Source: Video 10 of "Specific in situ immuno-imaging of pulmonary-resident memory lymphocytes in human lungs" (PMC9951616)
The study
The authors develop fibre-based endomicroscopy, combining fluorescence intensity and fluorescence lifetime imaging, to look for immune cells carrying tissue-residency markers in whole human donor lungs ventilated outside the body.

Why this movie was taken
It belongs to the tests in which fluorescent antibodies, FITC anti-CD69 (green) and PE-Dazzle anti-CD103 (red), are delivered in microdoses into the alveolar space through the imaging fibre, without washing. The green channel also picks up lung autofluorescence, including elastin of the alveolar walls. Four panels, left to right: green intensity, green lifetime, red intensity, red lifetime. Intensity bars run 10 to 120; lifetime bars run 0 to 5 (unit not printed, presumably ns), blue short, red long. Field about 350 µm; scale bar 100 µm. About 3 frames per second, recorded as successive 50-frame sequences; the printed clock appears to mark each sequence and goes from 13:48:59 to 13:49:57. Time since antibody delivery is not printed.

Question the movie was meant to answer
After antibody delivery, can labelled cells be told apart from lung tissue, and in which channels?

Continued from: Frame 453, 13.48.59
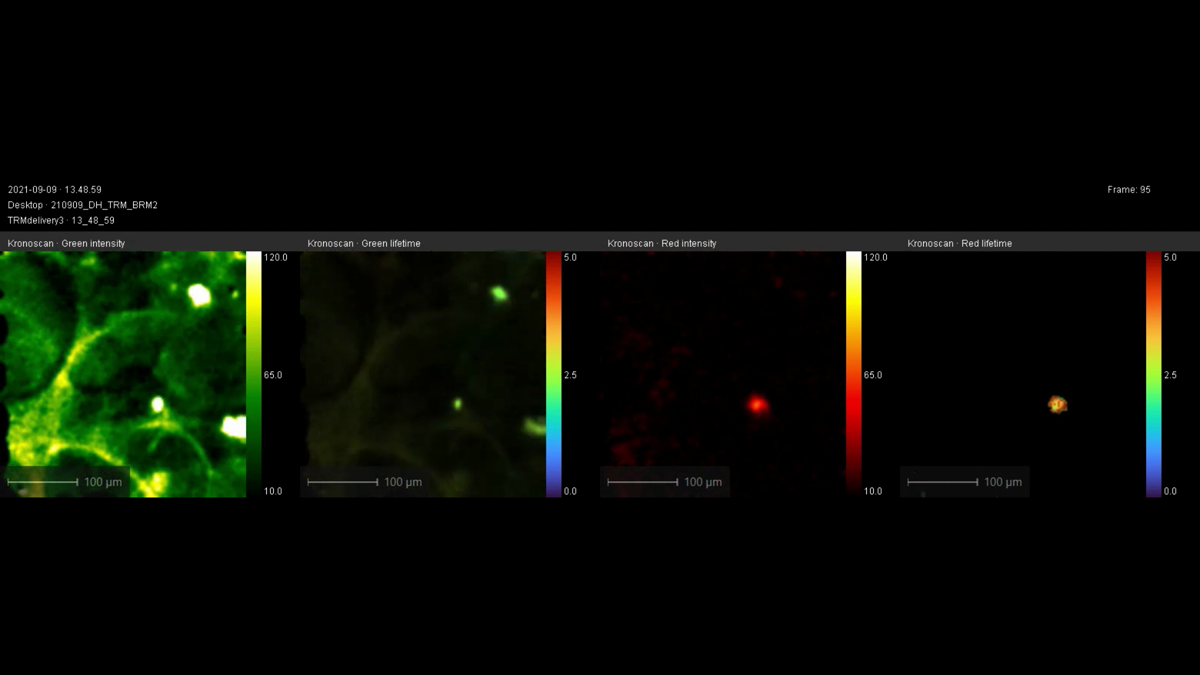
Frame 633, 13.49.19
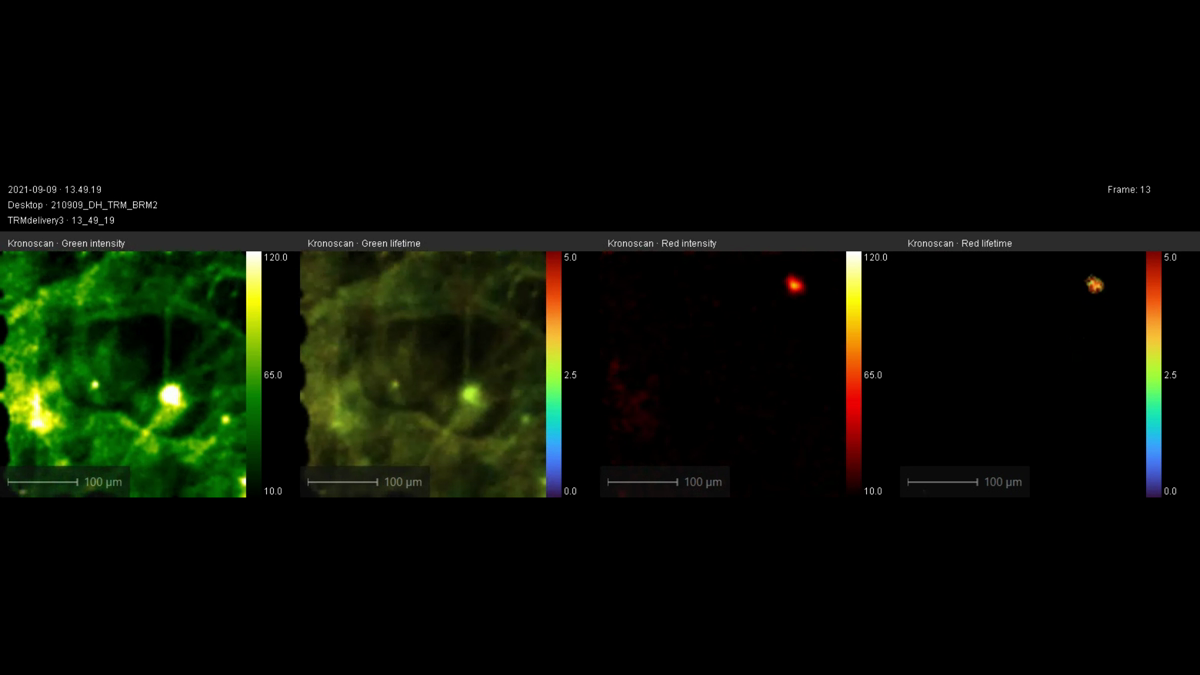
The alveolar wall settles, then slides faster again, and in doing so it undoes the dual-label candidate. The CD103-channel body first trails the green body it overlapped, then separates steadily to more than 50 µm, and now stands alone with no bright green partner. The convergence in my last note was therefore most likely two objects passing on separate layers. The CD103-channel body persists for more than six seconds, stays compact with a core of about 15–20 µm and a lifetime near 3.3–3.7, and moves with the tissue. It is the most durable CD103 candidate so far, though a PE-Dazzle clump still fits. The other candidate, beside the large green body, is carried across the field edge.

Beside a thin septum, a dim, two-lobed patch brightens within about two seconds into a saturated body roughly 30 µm across, with a slightly shorter green lifetime than the wall and no CD103 signal. Approach into focus explains this better than sudden anti-CD69 binding; it is probably another macrophage or FITC clump. A group of very bright bodies reading about 2.3–2.4 passes along the field margin meanwhile, and a lymphocyte-sized green spot also brightens nearby.

The tissue looks continuous across the clock change, so the jump probably marks a new recording sequence rather than a long gap. As the brightest bodies leave view, the lifetime panel brightens, probably by display rescaling.

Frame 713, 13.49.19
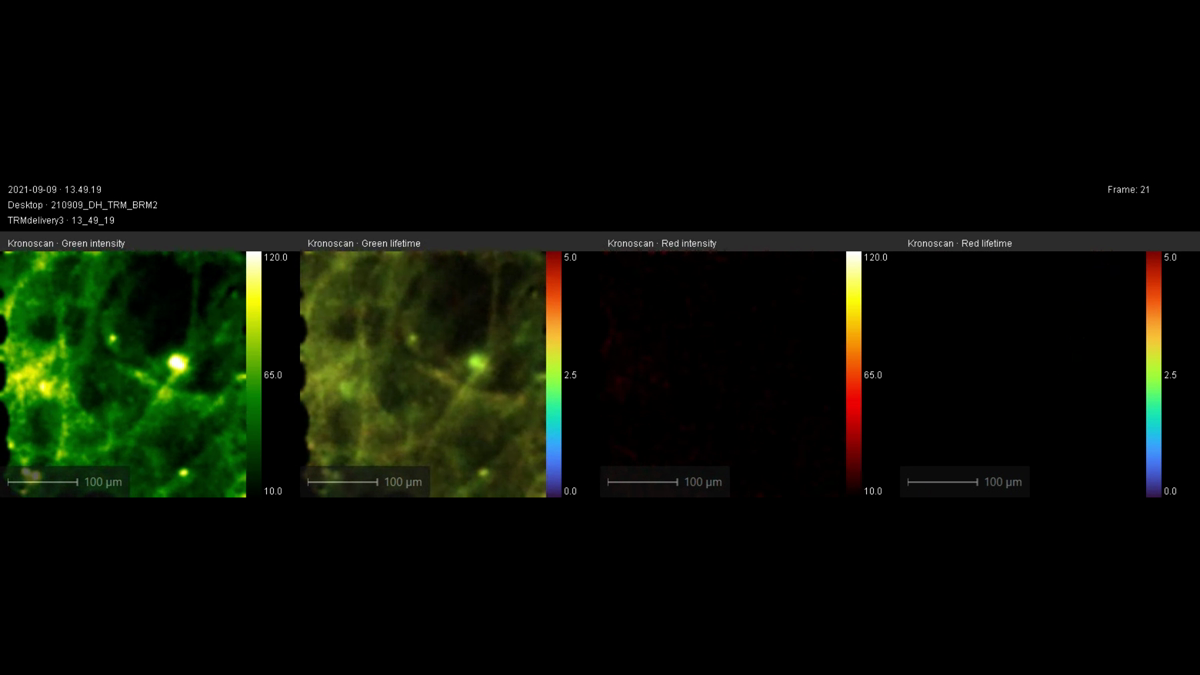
The alveolar tissue slows to about 6 µm per step, but its parts move unequally, so the septa seem to stretch or unfold rather than simply slide. The large short-lived body shifts about 45 µm overall and the lymphocyte-sized green spot about 65–70 µm. A veil of hazy wall clears from the airspace between them, leaving a darker lumen with a sharper curved rim. Local inflation would fit, as would a change in fibre pressure or depth.

The green spot nearly fades, then recovers within about two seconds. Passage through focus explains this better than antibody binding and loss. The large body's saturated area shrinks, but it stays beside its septal junction, which supports attachment to the wall.

The compact CD103-channel body intensifies to saturation, with a lifetime near 3.5, then is carried across the field edge; its disappearance is an exit, not lost labelling. It stood out clearly because walls contribute only faint haze in that channel, but contrast alone cannot separate a CD103-bearing cell from a PE-Dazzle clump.

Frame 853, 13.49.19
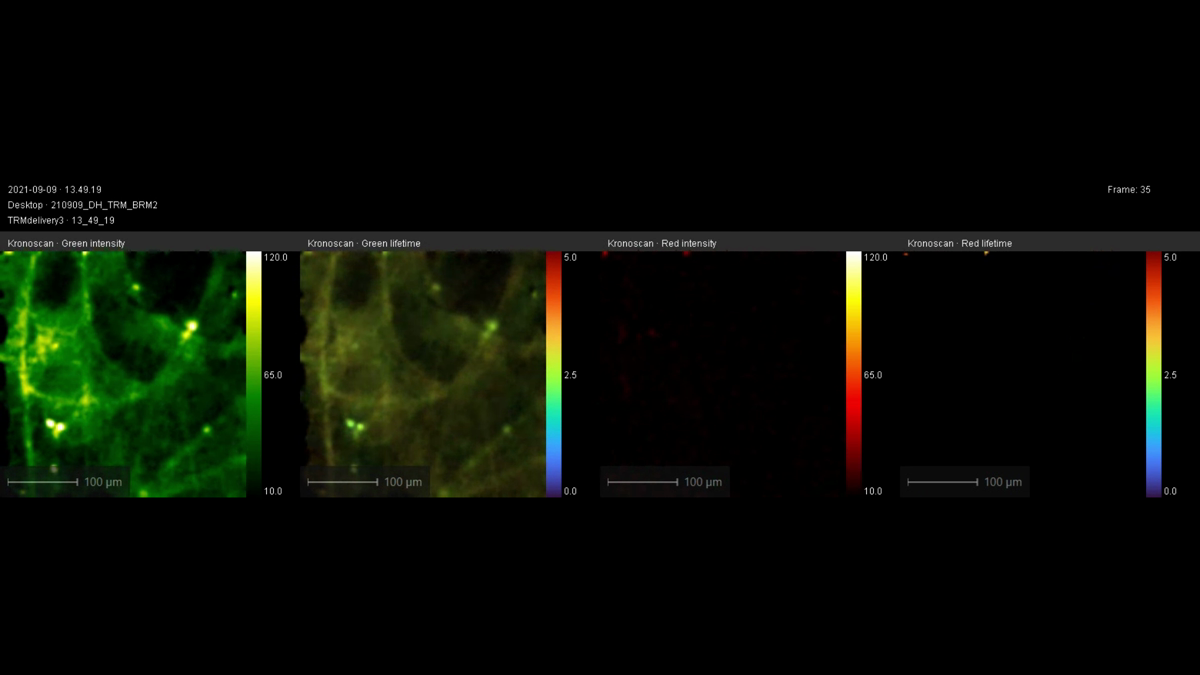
The alveolar wall drifts past the fibre more and more slowly, from about 7 µm per step to almost nothing, then resumes gently. As it moves, the broad patchy sheet thins and dims, while two steep strands and a cross-strand sharpen into a frame beside an enlarging dark lumen. Folded septa are probably opening out or turning edge-on, as in partial inflation, though a change in fibre pressure or depth would look the same. The weak CD103-channel haze lies mainly over that sheet and fades with it, favouring autofluorescence or bleed-through.

A tight group of two saturated bodies, each roughly 10–15 µm, with a dimmer third lobe, rides in with the wall. It keeps its arrangement and a shorter green lifetime, near 2.4–2.5, without a CD103 partner. Clustered macrophages, CD69-labelled cells or a FITC clump could all look like this.

The large body shrinks from about 26 to 17 µm across at its septal junction but stays bright, probably because it is partly leaving focus. CD103-channel flecks at the field edge are too brief to count as cells.

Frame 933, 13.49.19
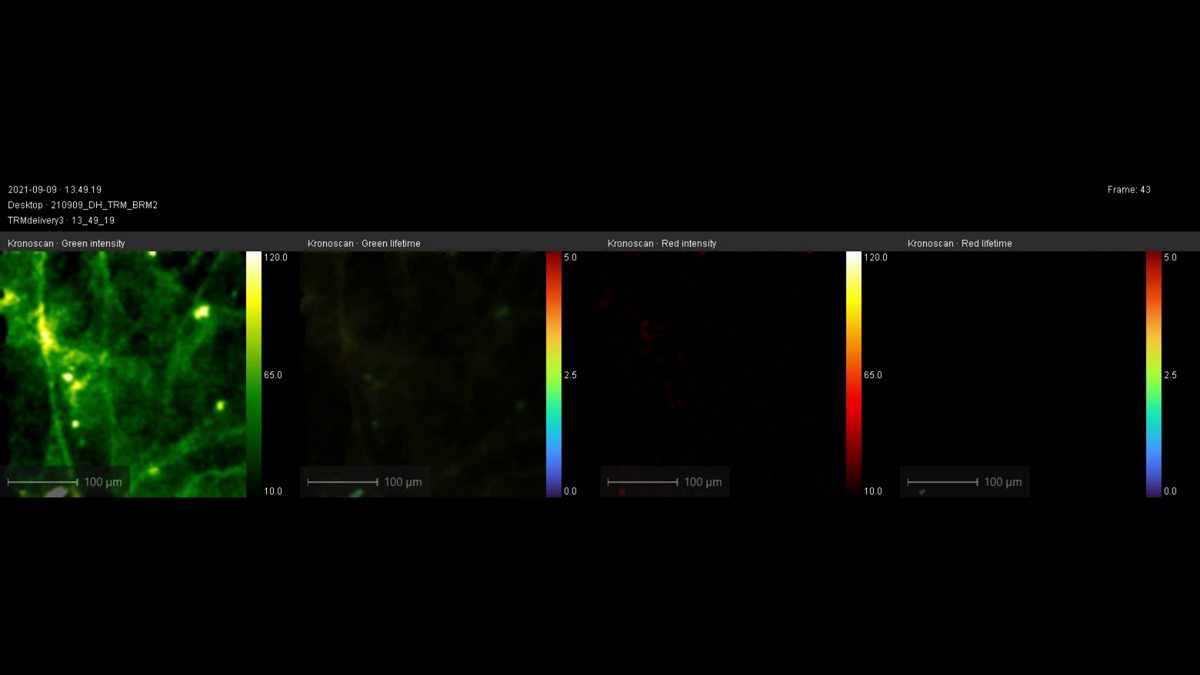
The alveolar wall partly reverses the opening described in my last note. Over about two and a half seconds, the cross-strand is drawn up toward a bright wall junction, and hazy septum veils the dark lumen. The paired bodies travel about 65 µm but the large junctional body only about 25 µm, so the intervening tissue shortens or folds, as in partial recoil or altered fibre pressure. Faint CD103-channel haze returns over the thickened junction, again favouring autofluorescence or bleed-through.

The junctional body keeps its reduced size of about 17 µm; its brightness dips and then recovers to near saturation within a second, which fits small changes of focus rather than antibody binding. The pair dims and rearranges beside its third lobe, so tilting or loose association is possible. A lymphocyte-sized spot brightens nearby while travelling with it, without a CD103 partner.

A very bright, short-lived body enters at the field edge, with weak CD103-channel signal: a macrophage or antibody clump would fit. The lifetime panel dims as it arrives, probably through rescaling.

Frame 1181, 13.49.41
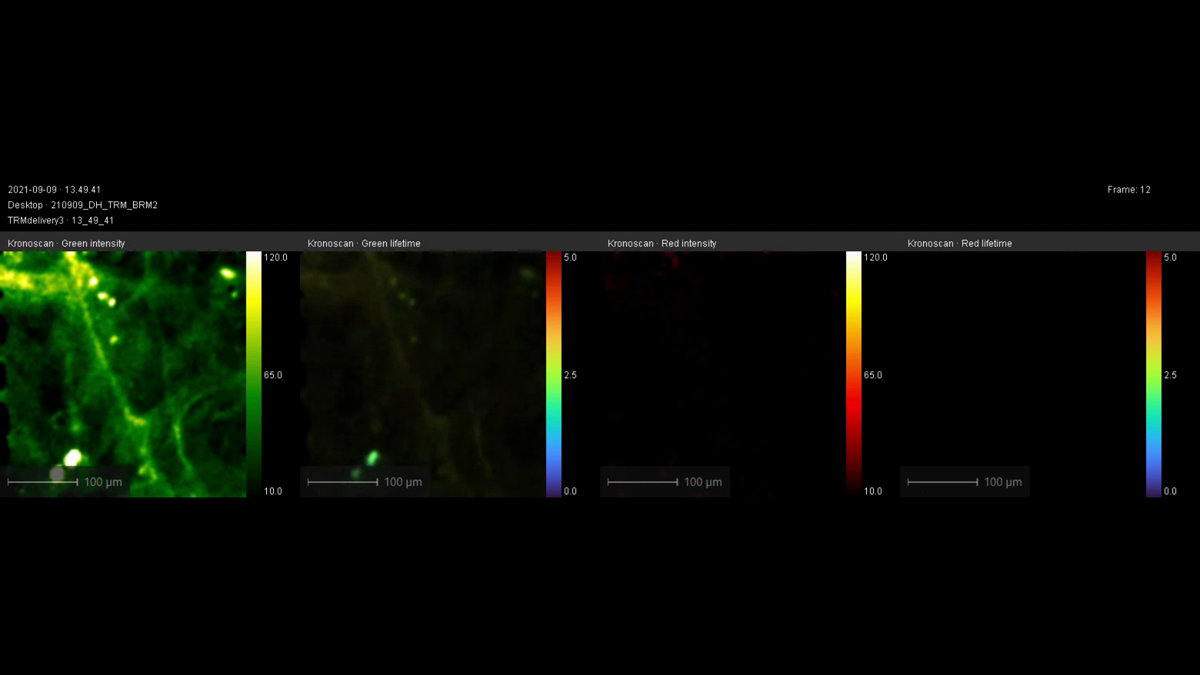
The alveolar wall keeps drawing past the fibre, fastest just before the clock change and then easing, but it deforms rather than sliding as one sheet. The paired bodies and their lymphocyte-sized companion travel about 125 µm, the large edge body perhaps 50 µm. Meanwhile a strand straightens and tilts by roughly 15°, exposing about 200 µm between two wall junctions, close to a human alveolus's width. Local stretch under ventilation or fibre pressure would fit, as would layers slipping past each other.

The pair stays about 18 µm apart and its companion about 50 µm away, and the dimmed partner recovers, so its earlier rearrangement was more likely focus or tilt than loose association. All three probably sit on one stretch of wall, without CD103-channel partners.

The edge body proves to be two adjoining short-lived bodies, the brighter about 20–25 µm long, with a lifetime near 2.1 against 2.8 in the wall. The CD103-channel signal over the brighter one comes and goes and has no clear lifetime, favouring bleed-through from macrophages or FITC clumps over dual-labelled cells. Faint CD103-channel haze again follows the thickened junction.

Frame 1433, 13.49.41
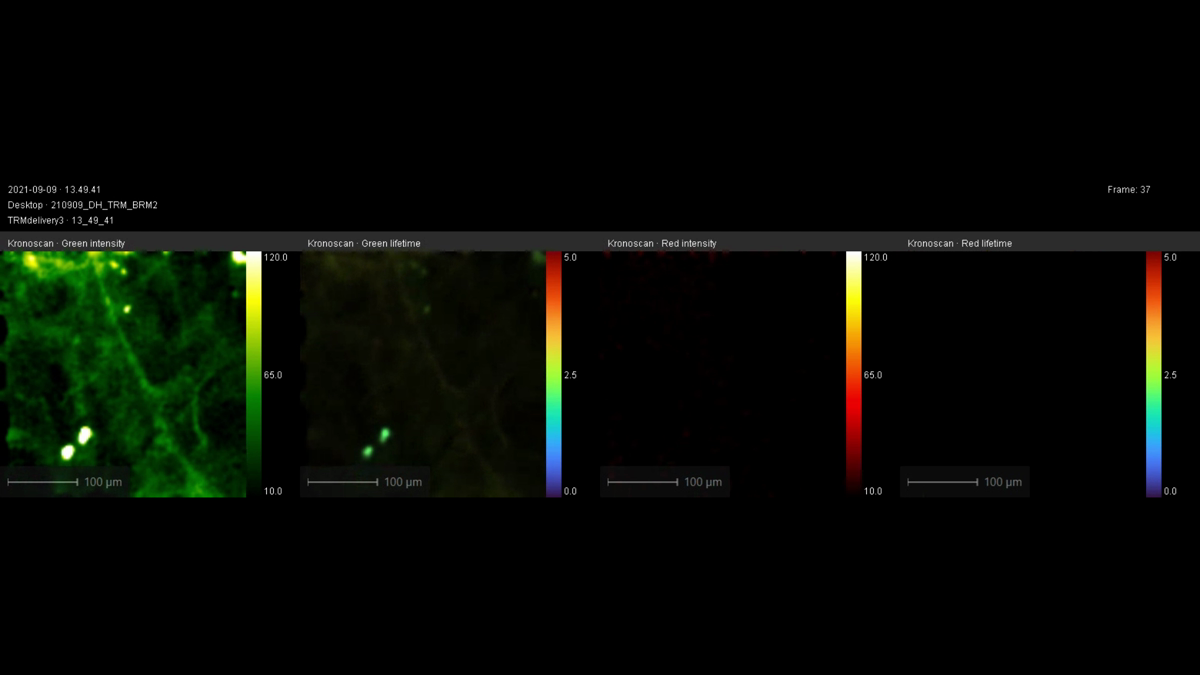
The alveolar wall now creeps rather than jumps, moving about 45 µm in roughly eight seconds without reversing. Slow relaxation of the tissue or drift of the fibre fits better than a quick ventilator stroke, though the breathing rate is unknown. The paired bodies, their companion and the strand's far junction travel almost together, so the local stretch has largely stopped. This supports the three bodies sitting on one stretch of wall; the flicker of their brightness is more likely focus than antibody binding or loss. The strand itself dims as it probably leaves focus.

The two edge bodies move about 35–40 µm and stay about 35 µm apart, so they probably sit on neighbouring wall too. The second only seems to brighten because it emerges from under the scale-bar overlay. Both keep a lifetime near 2.1–2.2, well below the wall's.

A very faint CD103-channel speck keeps recurring over the brighter one, without a measurable lifetime. Bleed-through or autofluorescence explains that better than CD103, so a macrophage or FITC clump remains likelier than a dual-labelled T cell.

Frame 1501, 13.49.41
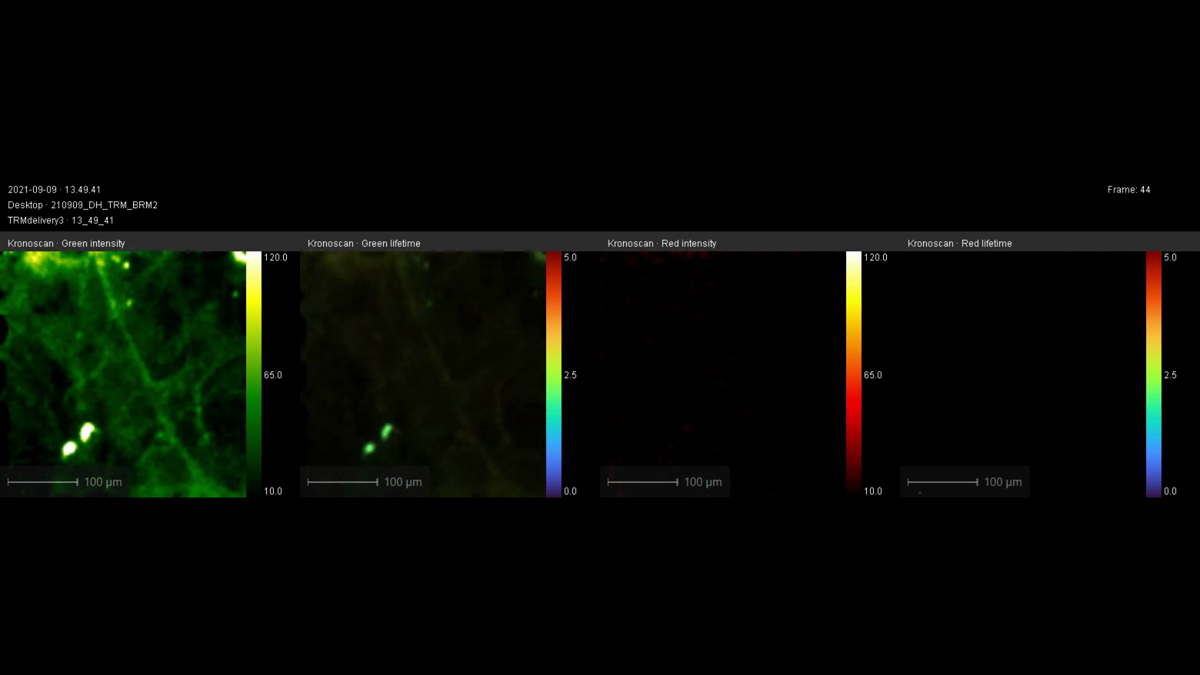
The alveolar wall has almost come to rest. Over about two seconds the strand's far junction, the lymphocyte-sized companion and the two large short-lived bodies shift only about 5–10 µm in roughly the same direction, continuing the earlier creep. Neither inflation nor recoil is evident, so the tissue is probably still relaxing against the fibre, or the fibre is drifting.

The companion dims, recovers and dims again within single frames. Antibody binding and loss would not reverse so quickly, so slight movement through focus or between fibre cores is likelier. A fine curved strand, perhaps a thin elastic fibre, flickers similarly. The paired bodies near the companion creep toward the field edge but remain in view, keeping their spacing from it.

The two large bodies hold their spacing and a lifetime near 2.1–2.2. The faint CD103-channel speck over the brighter one is intermittent and has no measurable lifetime. They therefore stand out from tissue by green brightness and shorter lifetime, which does not settle whether they are macrophages, FITC clumps or CD69-labelled cells.

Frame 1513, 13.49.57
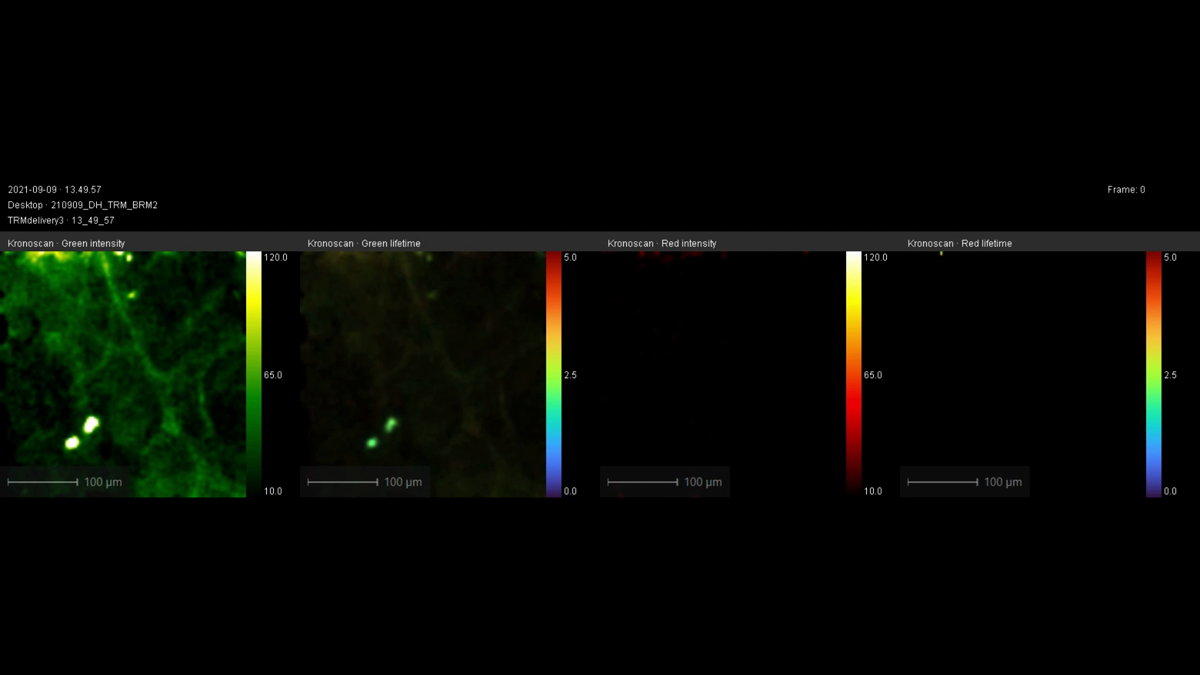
The alveolar wall keeps creeping past the fibre across the clock change, which probably marks another new recording sequence rather than a long gap. The two large bodies, the lymphocyte-sized companion and a curved septal branch all shift about 10–12 µm the same way with nearly unchanged spacing. The tissue therefore carries its bright passengers almost as one sheet, through slow relaxation or fibre drift, with no sign of inflation, recoil or crawling.

The paired bodies have now reached the field edge, still about 50 µm from the companion, so all three keep riding on one stretch of wall.

The brighter large body now looks two-lobed, as slight turning, focus or two touching cells could produce. Both large bodies keep a lifetime near 2.1–2.2, while the faint CD103-channel speck over the brighter one is absent, weakening the dual-label reading. The remaining CD103-channel haze is confined to the field edge, where the thickened junction lies, again favouring autofluorescence, bleed-through or edge noise. Macrophages, FITC clumps and CD69-labelled cells remain unresolved.

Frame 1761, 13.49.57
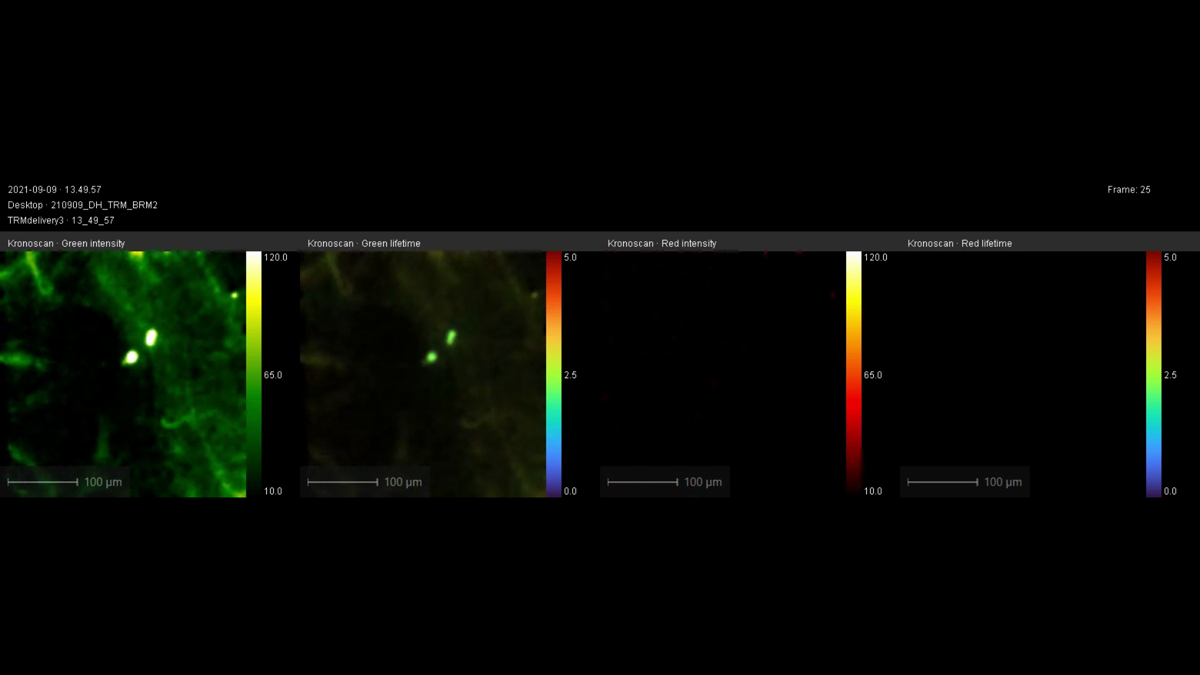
The alveolar wall creeps for about seven seconds and then slides abruptly, carrying its passengers with it. The two large bodies and the septal branch shift only about 15 µm together, then the bodies jump roughly 135 µm in little over a second while staying about 40 µm apart. That pace rules out crawling; a ventilator stroke or fibre movement would fit, and the paired spacing suggests they share one stretch of wall.

The slide leaves both bodies at the margin of a broad, dark, probable airspace, where alveolar macrophages are known to sit, though antibody clumps could lodge there too. Their lifetime, perhaps nearer 2.5 now, remains shorter than the wall's, and no CD103-channel partner appears. The brighter body's two-lobed outline comes and goes, so focus or turning is likelier than two touching cells.

The companion and thickened junction leave the field, and most CD103-channel haze goes with the junction, as expected if the haze belonged to tissue or clinging antibody.

